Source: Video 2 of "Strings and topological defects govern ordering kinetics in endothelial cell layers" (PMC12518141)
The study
The authors grow confluent layers of primary human aortic endothelial cells (HAOECs) in flow channels, apply a constant shear flow, and follow cell orientation over several millimetres by stitched phase contrast imaging (×10 air objective), alongside simulations.

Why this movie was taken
It is the Supplementary Video 1 recording (20 dyn cm⁻², flow from left to right) with the orientation analysis overlaid. Left: large field, scale bar 1 mm. Right: enlargement of the dashed box, scale bar 100 µm. Colour gives the local orientation angle α (key at left; 0° is parallel to the flow, ±90° perpendicular). Black rods in the enlargement show the local director, computed in 130 µm boxes. Dots mark topological defects, points where the orientation is disrupted: red +1/2, blue −1/2. The clock runs from 0 to 64 h; images were acquired every 20 min, but the movie has only 74 frames. The "Regime" label is the authors' own division of time.

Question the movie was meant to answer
How do local cell orientation and the number and position of defects change over time under shear flow?

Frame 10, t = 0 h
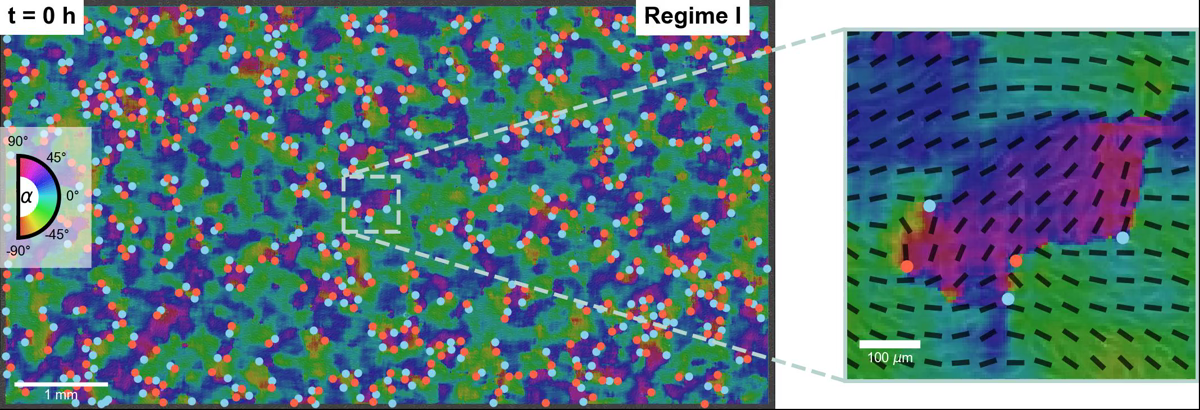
Human aortic endothelial cells form the inner lining of the aorta, a single sheet joined by VE-cadherin junctions and anchored to the substrate by focal adhesions. From other work, these cells sense shear through junctional complexes containing PECAM-1, VE-cadherin and VEGF receptors, among other sensors, then remodel actin stress fibres, microtubules and adhesions over many hours, elongating and turning relative to flow. Because elongated neighbours also tend to line up with one another, the monolayer behaves like a nematic. The experiment asks how this mutual alignment and the external cue of a 20 dyn cm⁻² flow together reorganise the sheet.

At the start, order is only local. Neighbouring cells share a direction over patches of roughly one to a few hundred micrometres, but adjacent patches tilt to opposite sides of the flow axis. Most patches lie within about 45° of that axis, so the layer is not fully random; this bias probably predates the shear, perhaps arising from seeding or channel geometry. Hundreds of +1/2 and −1/2 defects, often in close pairs, mark where directions cannot be reconciled. In the enlargement, a steeply tilted group interrupts cells lying nearer the axis, and defects of both signs sit along its margins.

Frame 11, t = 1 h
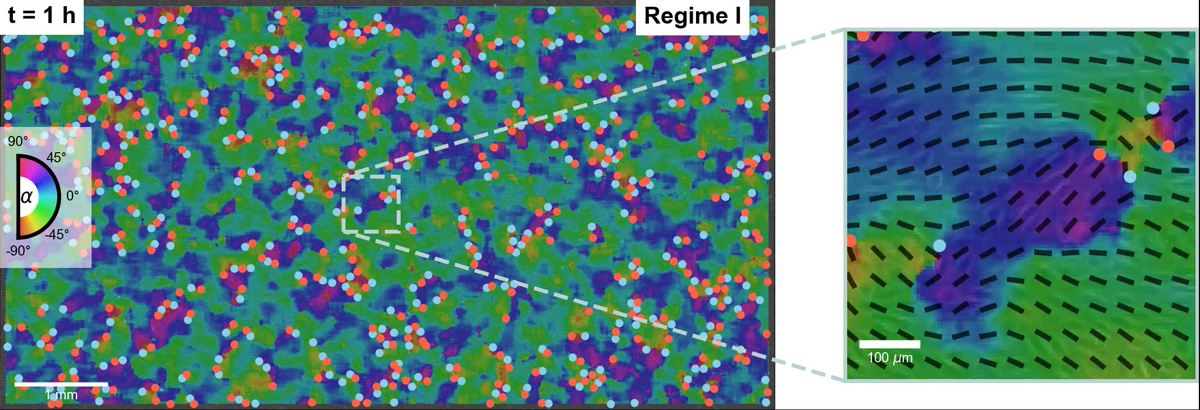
The endothelial sheet is reshuffling its local directions and edging only slightly toward the flow. In the enlargement, the steeply tilted group shrinks and swings toward the axis: its near-perpendicular margin is gone and its core now lies at roughly 45-60°, while the cells beneath it tilt more consistently to the opposite side. A new misaligned spot appears beside its downstream end, with defects of both signs, so local disorder has moved rather than disappeared.

Across the layer, defects fall by about a tenth, from roughly 345 to 310 of each sign; they are still often paired, and many occupy new sites. Defects mark mismatches between neighbours and are not tied to particular cells, so modest turns by a few cells can shift, create or cancel a pair. In other endothelial work, flow activates Src-family kinases at junctions within seconds (PMC11294477), whereas stress-fibre realignment takes hours. This first hour is therefore probably junction and protrusion remodelling plus ordinary cell motility, with at most a weak shared turn toward the flow axis.

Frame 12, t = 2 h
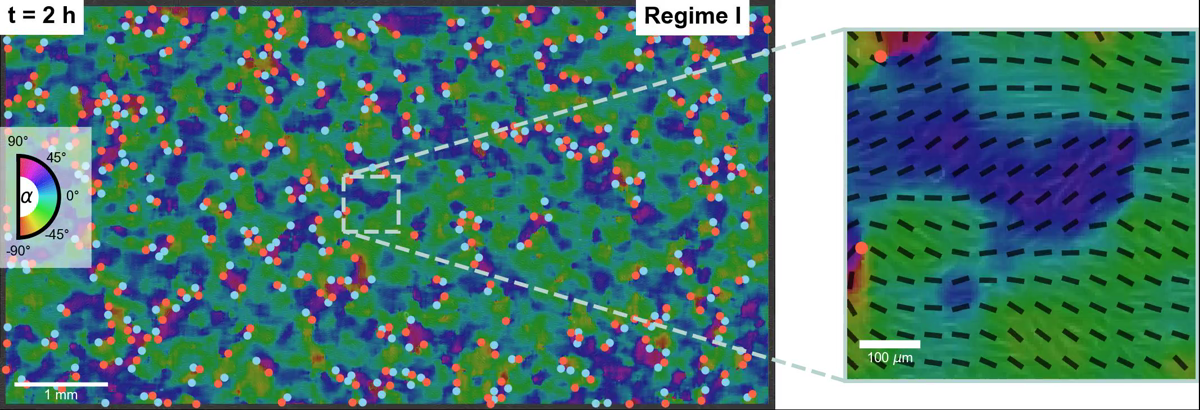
The endothelial sheet is starting to resolve its sharpest mismatches. In the enlargement, the steep group has turned further toward the flow axis, to roughly 30-45°, and now merges with upstream neighbours of similar tilt. The misaligned spot at its downstream end has gone, and the interior defects with it; two +1/2 defects remain near the upstream edge. The cells below still tilt the opposite way, so they have not yet followed the flow. Because both groups now lie within about 45° of the axis, the director can pass smoothly between them through 0°, with no defect needed.

Across the layer, near-perpendicular patches shrink and defects look somewhat sparser, most clearly in the downstream part. Close opposite-sign pairs probably annihilate as a few cells turn. Early shear-driven adhesion and actin remodelling could bias these turns, but neighbour alignment alone would also favour the axis here, since the patches straddle it.

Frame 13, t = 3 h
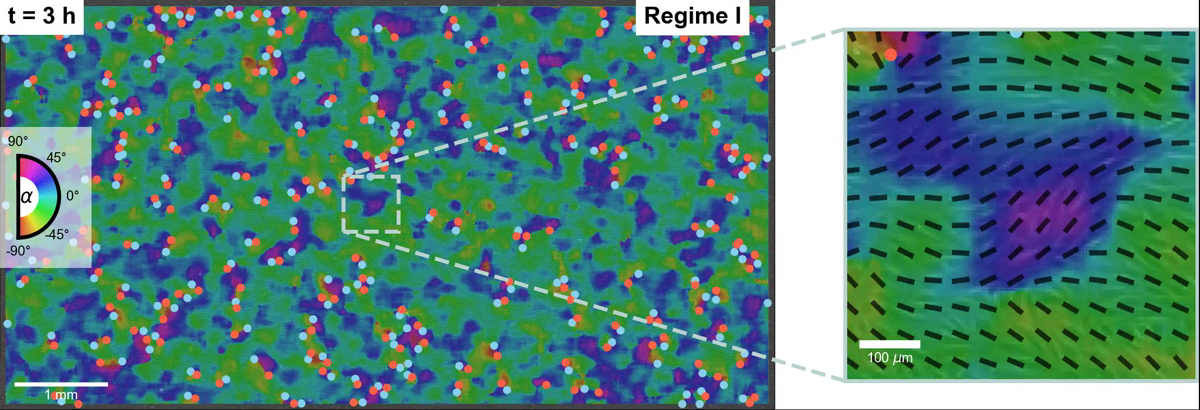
The endothelial sheet as a whole keeps turning toward the flow axis and losing defects, even though single patches still swing back and forth. In the enlargement, the steep group's core returns to about 50°, while cells below it lean further the opposite way. Its turn by 2 h was therefore a reversible fluctuation, not the start of lasting alignment as my last note implied. No defect opens around this core, because the director still passes smoothly through the flow axis between the two tilts. Meanwhile, the +1/2 defect midway along the upstream edge has left the view, and the steep cells beside it now lie closer to the axis.

Across the layer, about a quarter of the defects disappear within the hour, from roughly 245 to 185 of each sign, and the losses are spread over the whole field, although new close pairs still appear. Pair loss thus clearly outpaces pair creation. Underneath, motile cells are probably still jostling and exchanging neighbours. Phase contrast of the same culture shows them lengthening since 0 h, which should strengthen mutual alignment as well as any guidance by flow.

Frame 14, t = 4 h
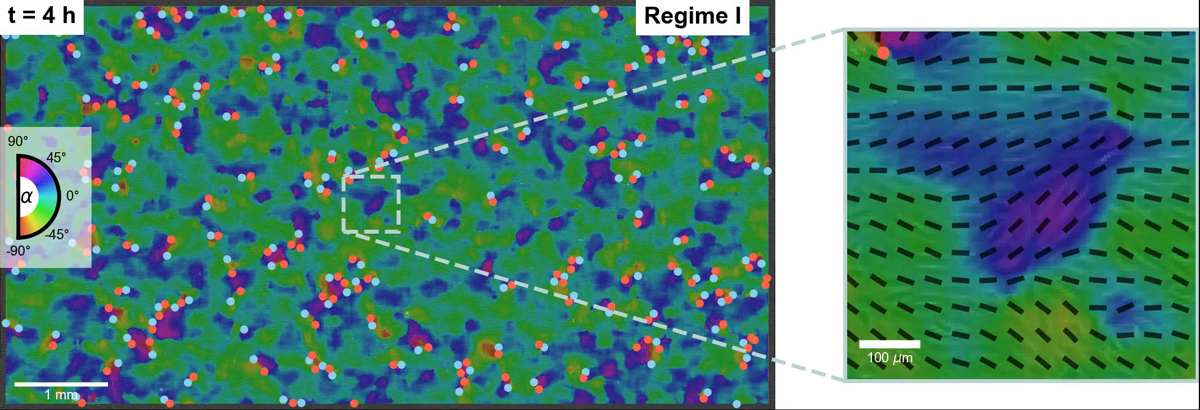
The endothelial sheet is smoothing its weaker mismatches quickly while its strongest ones persist. In the enlargement, the arm of tilted cells upstream of the steep group eases to roughly 15-30°, and the near-perpendicular corner at the upstream edge shrinks, still holding its +1/2 defect. The steep group itself stays near 45-50° and now forms a band running along its own cells' long axes, as if cells aligned end to end are holding one another in place. Below it, a patch leans to about -45°, and a small oppositely tilted spot appears beside that patch. No defect opens there, because directions still change through the flow axis.

Across the layer, defects fall by nearly another quarter, to roughly 145 of each sign, and most of the loss is in the upper half; near the downstream edge, some pairs disappear while others form nearby. Average alignment with the flow is clearly higher than at 0 h. Because the two opposite tilts straddle the axis, neighbour alignment competing with motility could produce this, with early shear-driven cytoskeletal remodelling biasing the turns; the overlay cannot separate the two.

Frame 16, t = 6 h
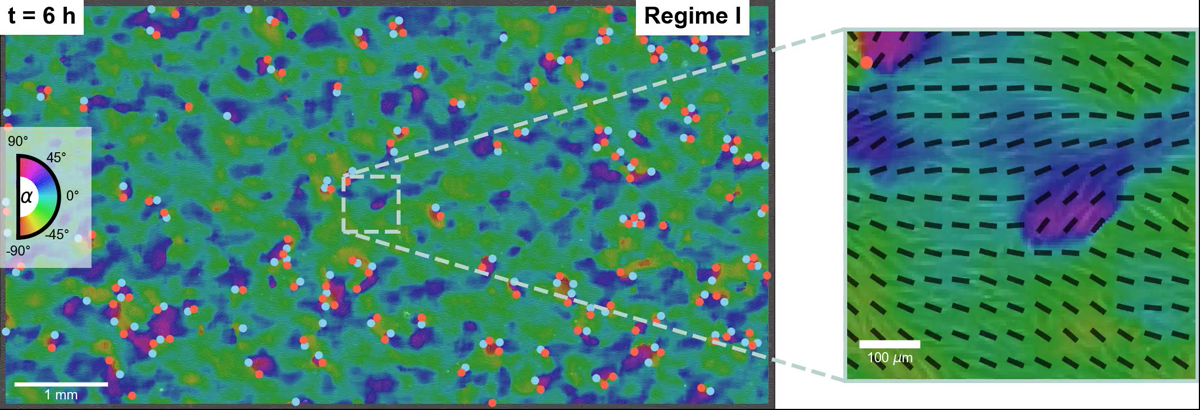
The endothelial sheet is drawing in toward the flow axis, but mainly from the positive side, mostly by wearing down misaligned groups from their edges. In the enlargement, the steep band shrinks to a compact island by 5 h and stays about that size at 6 h, while its core remains near 45-50°. Cells at its margin probably turn first because their neighbours lie near the axis, whereas core cells still have like-oriented neighbours. The loss of the band's outer parts weakens my idea that end-to-end alignment was holding it in place. The oppositely tilted patch below also eases, and the small spot beside it disappears. The upstream corner resists, keeping its near-perpendicular cells and +1/2 defect.

Across the layer, defects thin to roughly 120 of each sign, chiefly in the upper upstream part, but clusters persist or re-form near the downstream edge. Positive patches shrink while negative ones hold or spread, so the average direction is already sliding a few degrees to the negative side. Shear-guided cytoskeletal remodelling may now be adding to neighbour alignment, though neither explains this asymmetry.

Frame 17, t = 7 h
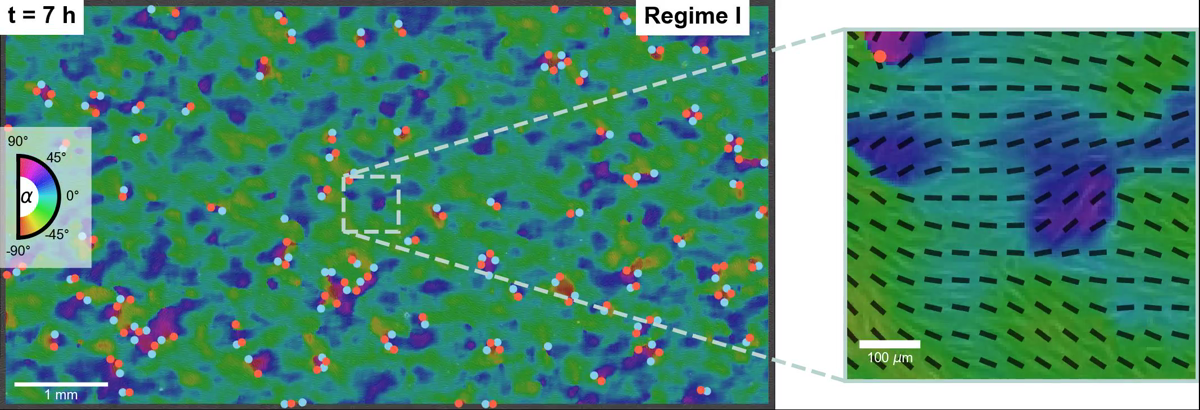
The endothelial sheet keeps losing defects where neighbouring tilts can be reconciled through the flow axis, and keeps them where steep opposing groups meet. Toward the downstream edge, one tight cluster of both signs disappears, although the tilted cells beside it remain, and another cluster shrinks to a single pair. A few cells turning probably closed these gaps by pair annihilation, without the whole patch aligning. Nearby, a strongly negative group still abuts a steep positive one. Its defect pair persists and a second appears just below, as expected where directions must change through the perpendicular. Steep patches near the upstream lower part of the layer also keep their clusters.

In the enlargement, the island's core eases to about 35-45°, but it swung this far before, so the turn may not last. A patch at the upstream edge steepens slightly, and the corner +1/2 defect stays. Flow guidance probably remains a weak bias on motile, mutually aligning cells.

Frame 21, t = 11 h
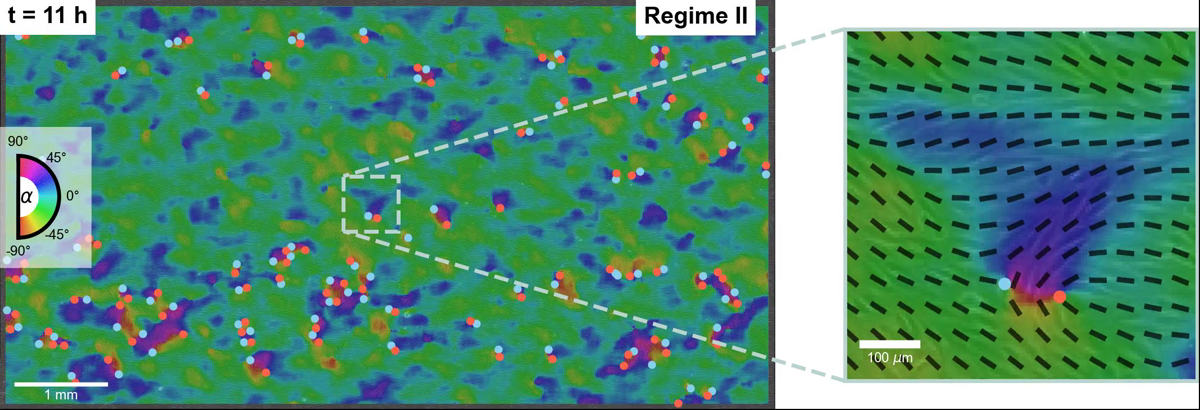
The endothelial sheet stops gaining alignment with the flow, because the negative lean that was already creeping in by 6 h takes over. Many near-axis areas now lean roughly 15-30° to that side, more than half of the layer tilts negative, and many shallow positive patches have shrunk. Defects fall to roughly 70 of each sign at 10 h, the lowest so far, then rebound to about 80 at 11 h. The upper half is now sparse, while defects cluster in the lower half, where steep positive groups persist, and a positive band near the downstream edge lengthens.

The enlargement shows the cost of this shift. The near-perpendicular corner and its +1/2 defect are gone by 9 h, while the island elongates and joins its upstream neighbours. Cells below it steepen the other way until, by 11 h, directions between them pass through the perpendicular and a ±1/2 pair opens. Mutual alignment around a tilt can thus create defects around holdouts.

A shared tilt suggests something beyond symmetric flow alignment, perhaps cytoskeletal handedness spread by neighbour coupling, though channel or seeding bias remains possible. The authors' Regime II begins here.

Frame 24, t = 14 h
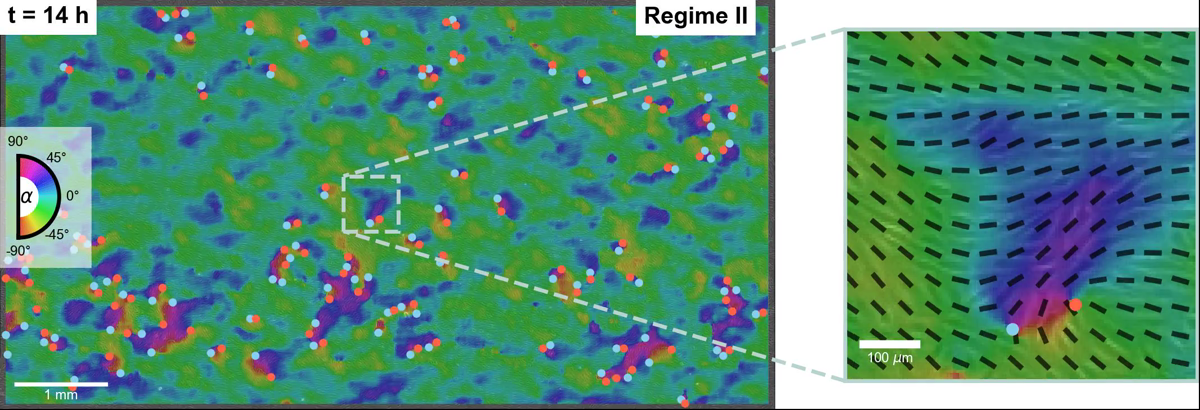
The endothelial sheet is sorting into a mostly negatively tilted majority and a few compact, steep positive holdouts. In the enlargement, the island's core turns away from the flow axis, to roughly 50-60°, while the arm that joined it to upstream neighbours at 11 h eases toward the axis, so that link was temporary. Its ±1/2 pair stays about 100 µm apart at the base, with near-perpendicular cells between. The core now lies almost at right angles to surrounding cells at about -30°. Turning either way costs similar effort, so neighbour alignment gives it little net direction, which may explain why the pair persists.

In the lower middle of the layer, a larger steep group becomes more continuous, and defects inside it give way to defects around its margin. Like-oriented cells probably reinforce one another there. New pairs elsewhere offset losses, so the defect total has stopped falling and holds at roughly 85-90 of each sign. Average alignment with the flow slips further, as local cohesion and the shared tilt outweigh flow guidance.

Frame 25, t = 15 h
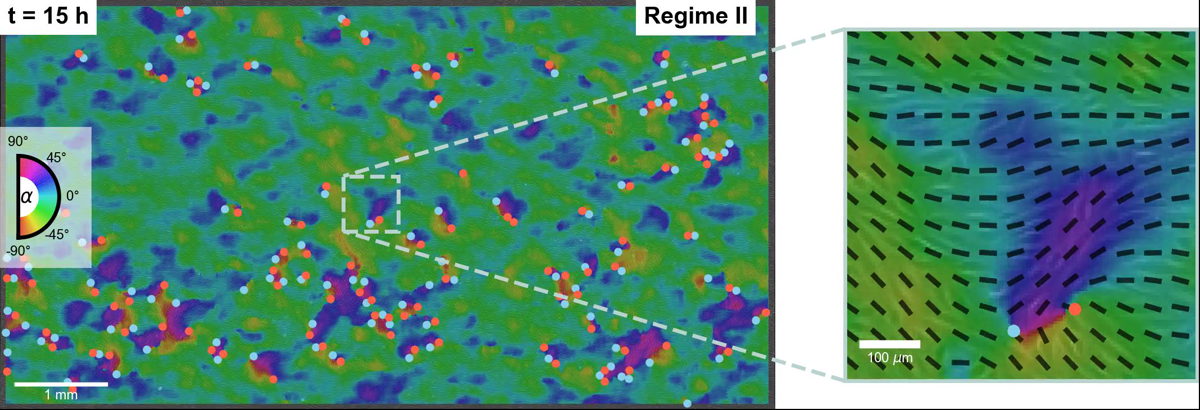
The endothelial sheet is concentrating its conflict at the borders between tilted groups, and the steep holdouts gain defects faster than they lose them. In the enlargement, the island's core holds near 50-60° while the broad near-perpendicular zone at its base narrows to a thin seam. Cells there have apparently joined one side or the other, so two internally aligned groups now meet almost at right angles. The ±1/2 pair still caps the seam's ends, about 100 µm apart.

Toward the upper downstream edge, negatively tilted cells wedged between steep positive groups acquire several new pairs along their shared borders, and pairs also multiply around the lower-middle group. By contrast, a steep group lower on the downstream side becomes more uniform and loses most of its internal defects. Defects thus seem to rise slightly this hour. Neighbour alignment is probably tidying each group while the majority's negative tilt sharpens the mismatch between them, though some close pairs may be transient.

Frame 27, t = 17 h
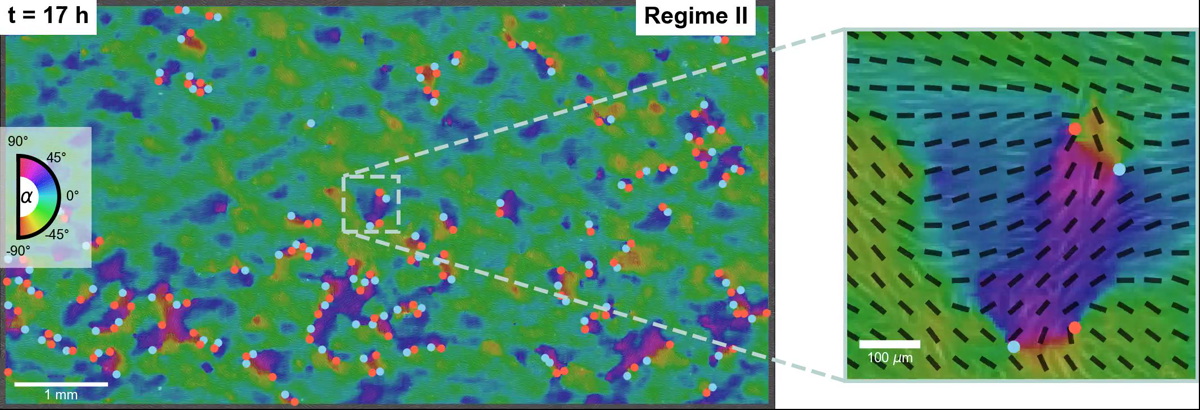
The steep holdout in the enlargement is turning further from the flow axis while its upstream flank is reconciled smoothly with its neighbours. Cells on that flank spread into a broad zone tilted about 10-20° positive. The core lengthens and steepens to roughly 60-70°. At its far tip, a small group tilted only slightly to the negative side at 16 h stands steeply negative by 17 h. Directions there now pass through the perpendicular, so a second ±1/2 pair opens, while the base pair persists. Neighbour coupling is probably pulling cells both ways round, through the axis on the flank and through the perpendicular at the tip, though motility could produce the same local turn.

Elsewhere, the lower-middle group stays cohesive and gains a pair along its upstream margin, while a tight cluster on its downstream side simplifies. The negative wedge near the upper downstream edge shrinks and loses pairs, so its burst at 15 h was transient. The total nevertheless dips only at 16 h and ends slightly higher, at roughly 105 of each sign, because new pairs open elsewhere.

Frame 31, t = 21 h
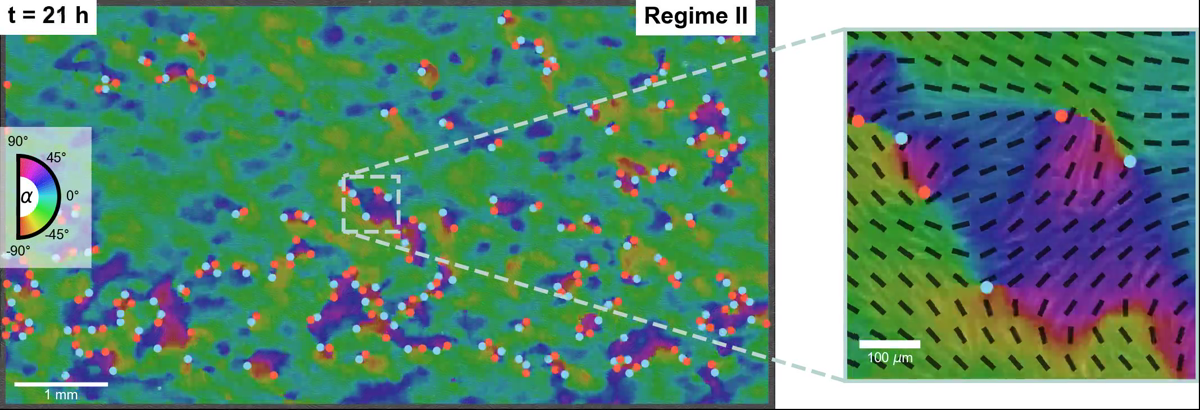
The steep holdout in the enlargement is recruiting neighbours instead of dissolving. Cells on its upstream flank turn from about 10-20° to 20-40°, so the smooth reconciliation I described at 17 h became a route for the holdout's spread. Its downstream base also extends until it joins another steep positive group by 21 h, while the core eases to roughly 45-55°.

The group's growth sharpens its conflict with the negative majority. A ±1/2 pair opens on the upstream flank at 19 h and persists. The base −1/2 stays near its corner, but its +1/2 partner is gone from view by 21 h as the near-perpendicular seam lengthens past the downstream edge. The tip pair closes by 19 h and reopens by 20 h, so a few cells there probably flip easily.

The same conflict is building across the layer: defects rise by about a quarter in these four hours, to nearly 130 of each sign, almost twice the minimum at 10 h. New pairs dot the formerly quiet middle and the lower half stays crowded, while average alignment with the flow keeps falling. Neighbour coupling is probably consolidating both tilts, which drives the sheet away from a common orientation rather than merely postponing it.

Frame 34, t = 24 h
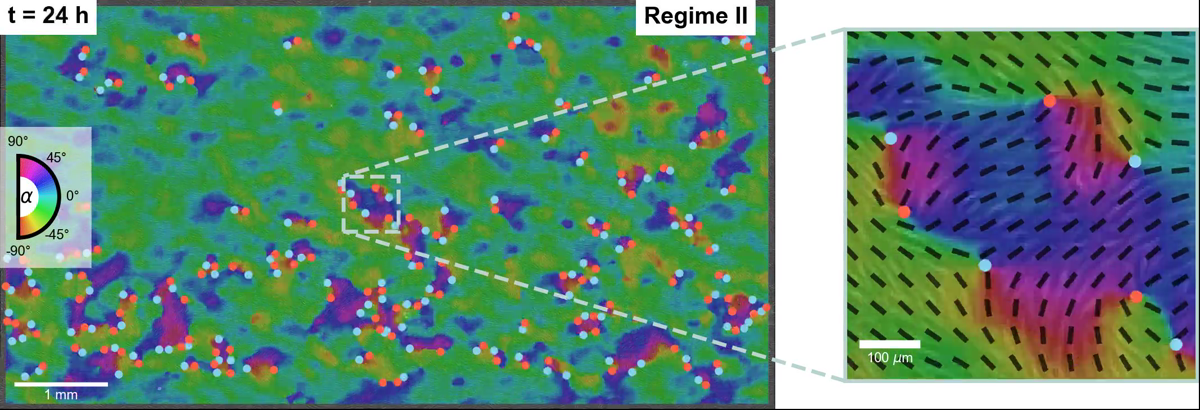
The joined holdout in the enlargement is splitting into a flow-leaning interior and steep margins. Most interior cells now tilt about 30-45°, while cells on the upstream flank, tip and base stand at roughly 60-90°. These margin cells probably feel competing pulls from the positive interior and the negative majority, and near-perpendicular is one compromise between them.

The flank pair persists, and the tip pair lasts all three hours, so cells there no longer flip as easily as I suggested at 21 h. Below, the long seam stays continuous until 23 h. By 24 h part of it is reconciled through the flow axis, and a +1/2 and a −1/2 mark the ends of that gap. New defects can therefore accompany partial alignment.

Across the layer, several clusters between downstream groups disappear, although a steepening group near the lower downstream edge stays ringed by defects. The defect total crests at roughly 135 of each sign at 22-23 h and is back near 125 by 24 h, suggesting that consolidation within groups now roughly balances conflict at their borders. Average alignment with the flow still declines, because the negative majority itself leans further from the axis.

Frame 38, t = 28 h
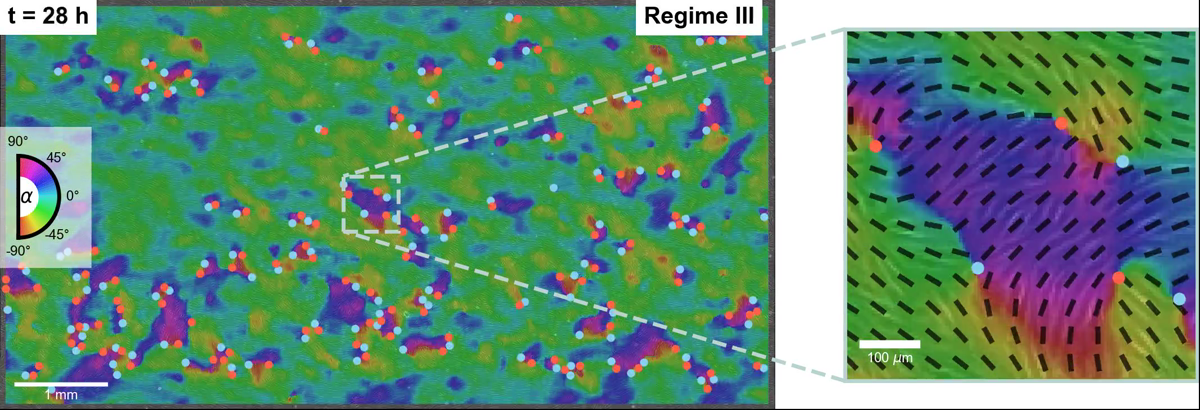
The steep holdout in the enlargement has pulled itself back together, so the split I described at 24 h was temporary. Its shallow interior cells turn away from the flow axis while most tip and flank cells ease, until much of the group shares a tilt of about 40-55°. Like-oriented neighbours are probably averaging out their differences, at the cost of a sharper step against the negative majority.

That border is crossed increasingly through the flow axis. The flank's +1/2 defect slides upstream by about 100 µm along it, and behind it near-perpendicular cells give way to cells near the axis. The tip pair draws closer as cells there join one side or the other. The base seam persists, still capped by its ±1/2 pair.

Across the layer, alignment with the flow reaches its low point: the negative majority leans furthest from the axis, with a mean tilt near -15°, and average alignment bottoms out at about the 0 h level. The order is not that of 0 h, since most cells now share one tilt. Defects climb back to roughly 130 of each sign at 25 h, then drop to about 120, though a cluster grows in the upper upstream part. The authors' Regime III starts at 26 h, close to this turning point, without an abrupt change in the sheet.

